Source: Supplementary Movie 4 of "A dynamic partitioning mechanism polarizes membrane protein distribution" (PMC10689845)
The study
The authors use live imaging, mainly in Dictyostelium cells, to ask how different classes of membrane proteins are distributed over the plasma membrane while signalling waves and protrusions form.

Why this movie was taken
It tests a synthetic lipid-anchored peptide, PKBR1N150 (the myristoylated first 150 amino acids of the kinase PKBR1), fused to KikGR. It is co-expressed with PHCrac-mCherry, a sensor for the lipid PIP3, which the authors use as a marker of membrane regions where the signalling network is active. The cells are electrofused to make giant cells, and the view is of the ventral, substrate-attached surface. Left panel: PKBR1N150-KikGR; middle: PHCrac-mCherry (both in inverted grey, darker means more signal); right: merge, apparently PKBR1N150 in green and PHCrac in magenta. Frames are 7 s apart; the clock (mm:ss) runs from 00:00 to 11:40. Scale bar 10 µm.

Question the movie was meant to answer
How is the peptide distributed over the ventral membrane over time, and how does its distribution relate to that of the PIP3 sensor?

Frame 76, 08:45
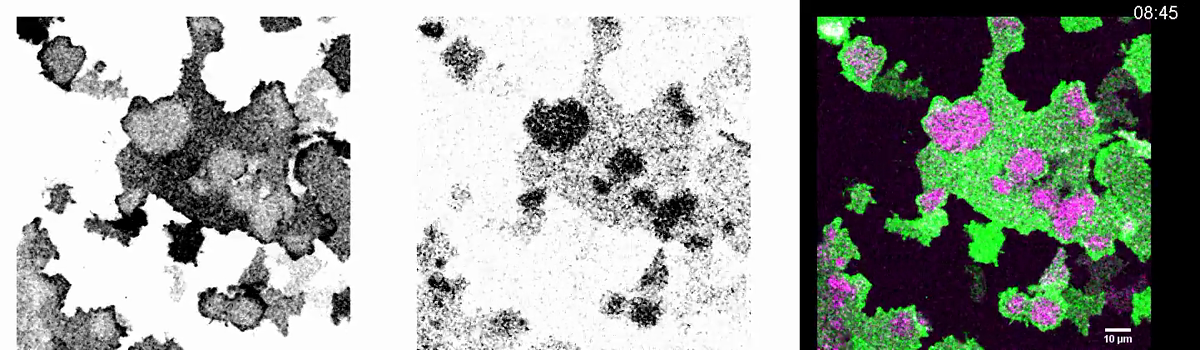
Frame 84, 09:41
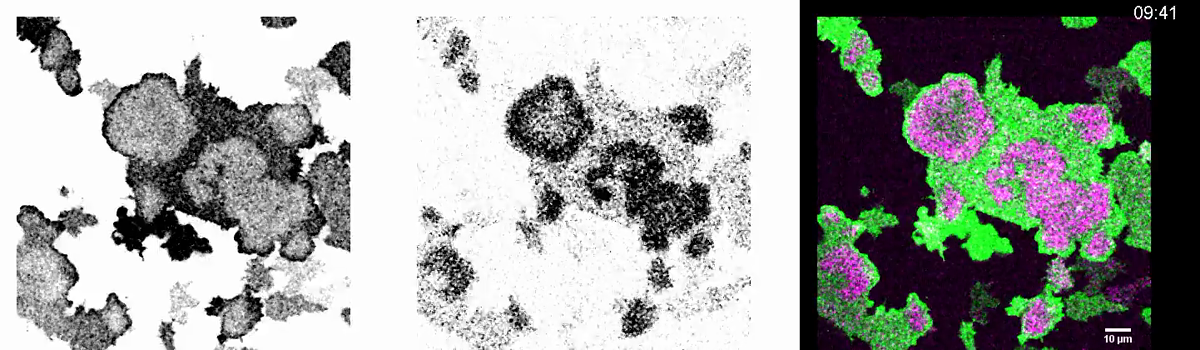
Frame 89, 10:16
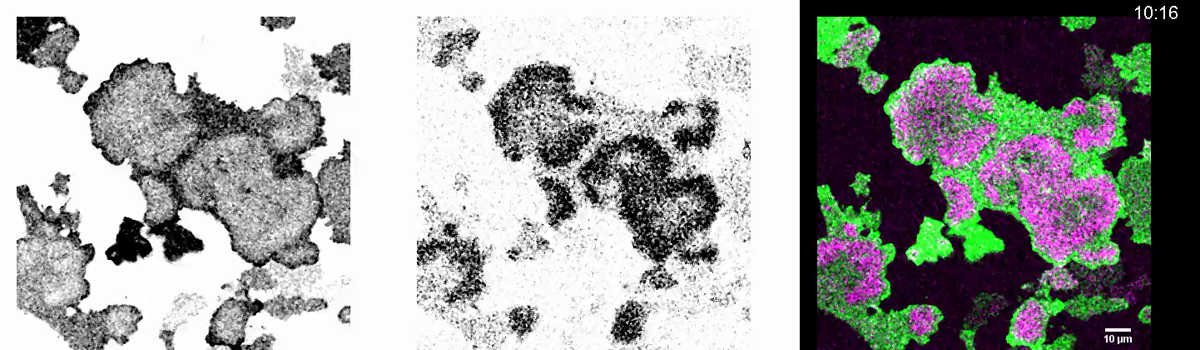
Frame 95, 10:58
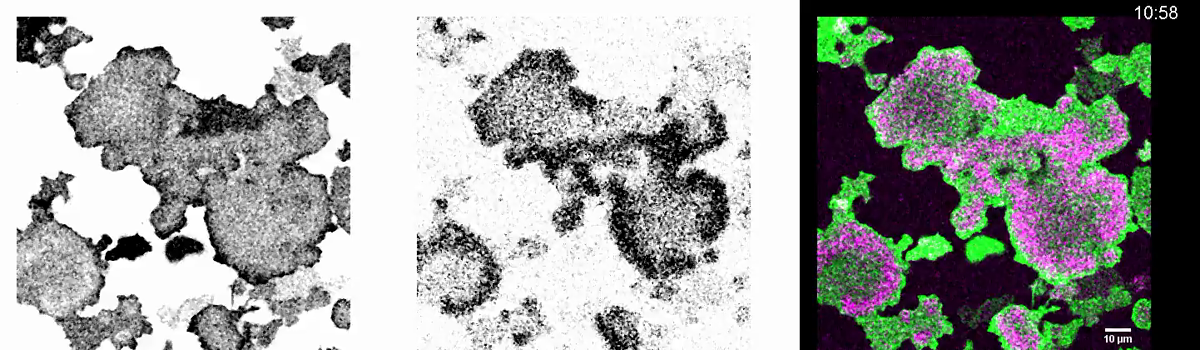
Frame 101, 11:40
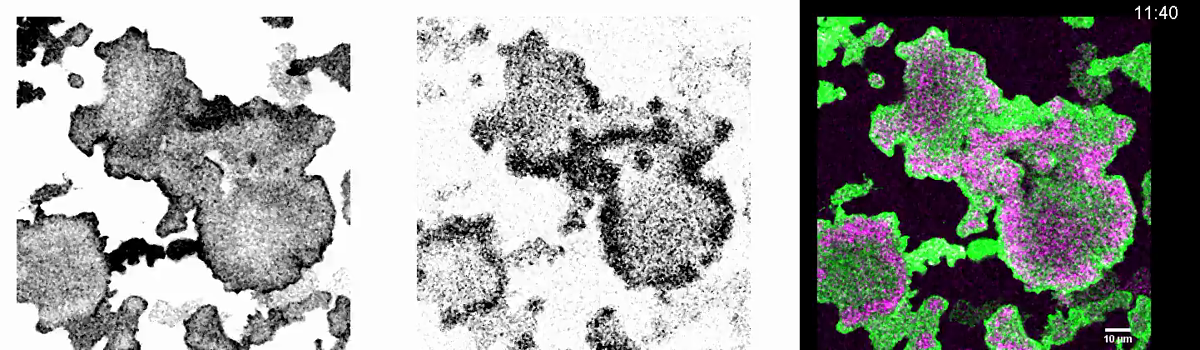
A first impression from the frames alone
PKBR1N150 exclusion outlasts PIP3: ring cores that have lost PHCrac stay peptide-poor for a minute or more. Seen: PHCrac thins in the upper-left core from about 09:06 to 09:13, yet the PKBR1N150 disc is still almost uniformly pale at 09:41, 09:55 and 10:16. The lower-right core and a separate neighbouring cell do the same. Loss at new patches takes only a frame or two after PHCrac appears. Inference: PIP3 is not the instantaneous determinant of exclusion. A slower membrane state (surface charge, another lipid, cortex, refractory state) may keep excluding the peptide, or return may be limited by transport. The membrane would then have at least three states: active, depleted with low PIP3, and resting.

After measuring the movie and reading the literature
Membrane peptide often returns after PIP3 fades
On the underside of a giant amoeba, membrane behind a PIP3 wave holds less of a lipid-anchored peptide than membrane ahead of it at the same PIP3-sensor level; the average return lag is about half a minute, varies widely from place to place, and its cause is untested.

What failed first: a minute-long return lag is not general, the directional-refill idea did not hold beyond one ring, and the cause cannot be tested in these movies.

A PIP3 wave strips this lipid-anchored peptide from the ventral membrane quickly and the peptide recovers later. At half-maximal PHCrac, membrane ahead of the peak holds 74% of its peptide span and membrane behind it 31%, after correcting real steps in green gain. The difference has the same sign in 28 of 30 measurable blocks of this movie and 47-49 of 54-58 blocks of the PKBR1 movie. Uniform cAR1 dips only 6-8%, so lifting is an unlikely cause. The mean return lag is 27 s (CI 6-52), against 7.6 s on loss. Yet block by block the return lag is positive in only 16 of 33, negative in 10 and undefined in 7. The loop therefore is robust; its size as a delay is not.

All three named cores are peptide-poor with PHCrac well below the ring, but two of three, both in the main cell, keep PHCrac above rest; only the lower-left cell is clean. Part of the upper-left core was refilling by f96-100.

Two explanations compete. Local back-state recovery lagging PIP3 fits the PKBR1 ring, where return follows the order of PIP3 loss (Spearman 0.76), and the authors' simulation, where B stays low after F has gone. Lateral supply fits one N150 ring, which refilled from the resting zone by position (-0.90) and hardly by time of PIP3 loss (0.32), with lags up to 105 s. I tested supply over all wakes: overall Spearman 0.18 with 3 of 8 windows positive in N150, and -0.20 with 5 of 10 in PKBR1. I therefore favour local recovery (0.45). Residual PIP3 remains a contributor. A third membrane state is not shown, and the authors' own refractory state would be peptide-rich.

Supplementary Fig. 2f is this movie, drawn as four stills up to 490 s with complementary line scans; the late cores come later and no lag is plotted. In review the authors answered a question on lag with zero-lag cross-correlations. PTEN re-entry over about 60 s was published in 2011 (PMC3199247). What is left as new is the measured asymmetry for two lipid-anchored PKBR1 constructs, one movie each: a modest new case of a known kind.

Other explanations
(a) Lateral resupply limits the return, alone or with (local recovery), about 0.25. For: the single N150 ring above; over the N150 movie median lag rises from 7 s (0-4 um from resting membrane) to 28 s (8-20 um). Against: overall Spearman only 0.18, and 3 of 8 windows positive; in Movie 1 Spearman -0.20, 5 of 10 windows positive. The one-ring front crossed about 27 um in 77 s, too fast for the published 0.4-0.5 um2/s (calculation is my inference), so flow, an advancing back state or dorsal exchange would be needed.

(b) Residual PIP3 or clipped display, about 0.2. For: 21-26% PHCrac excess remains in the main-cell wake. Against: at the same PHCrac level on the rising side much more peptide remains; lower-left core is at resting PHCrac.

(c) Lifting, focus or optics, about 0.05. cAR1 dips 6-8% against 35% for N150; but cAR1 is a different cell and movie, and small slits dim both channels in the early core.

(d) Gain change or bleaching: real steps, but the loop survives correction; about 0.05 as the main cause.

A third membrane state is not shown. In the authors' model the refractory state is high R and high B, hence peptide-rich.

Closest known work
PMC10689845 (source; passages and figures opened): same molecules; complementarity, lateral redistribution, F-B-R model with the lag implicit; reports no lag in review.

PMC3199247 (passages opened), nearest independent paper: PTEN re-enters the PIP3-rich inner territory by 'lateral ingression', mean transition 60 s to PTEN-rich and 73 s back. Same: back-marker return over about a minute. Differs: PTEN exchanges with cytosol.

PMC6203803 (passages opened): PTEN and PIP3 alternate in travelling waves; no lipid-anchored return in passages found.

PMC2907310, PMC6432713: search openings only.

Left as new: the measured rising/falling asymmetry for a lipid-anchored peptide and for PKBR1, one movie each. Six literature searches found no such measurement, which is not proof of absence.

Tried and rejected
General directional refill: tested and not supported. Return lag per block: sign not consistent. Open versus closed wakes: peptide lower in closed wakes (113 vs 142 for N150 at 56-84 s), but PHCrac also lower and cells differ, and the gap is gone by 133-175 s. First aligned traces with falling pixel numbers overstated the lag. Gbetagamma: no usable pixels. Late-cohort half-return usually undefined. cAR1 half-times unusable because the dip is so small; its normalised traces also loop, so the control rests on amplitude.

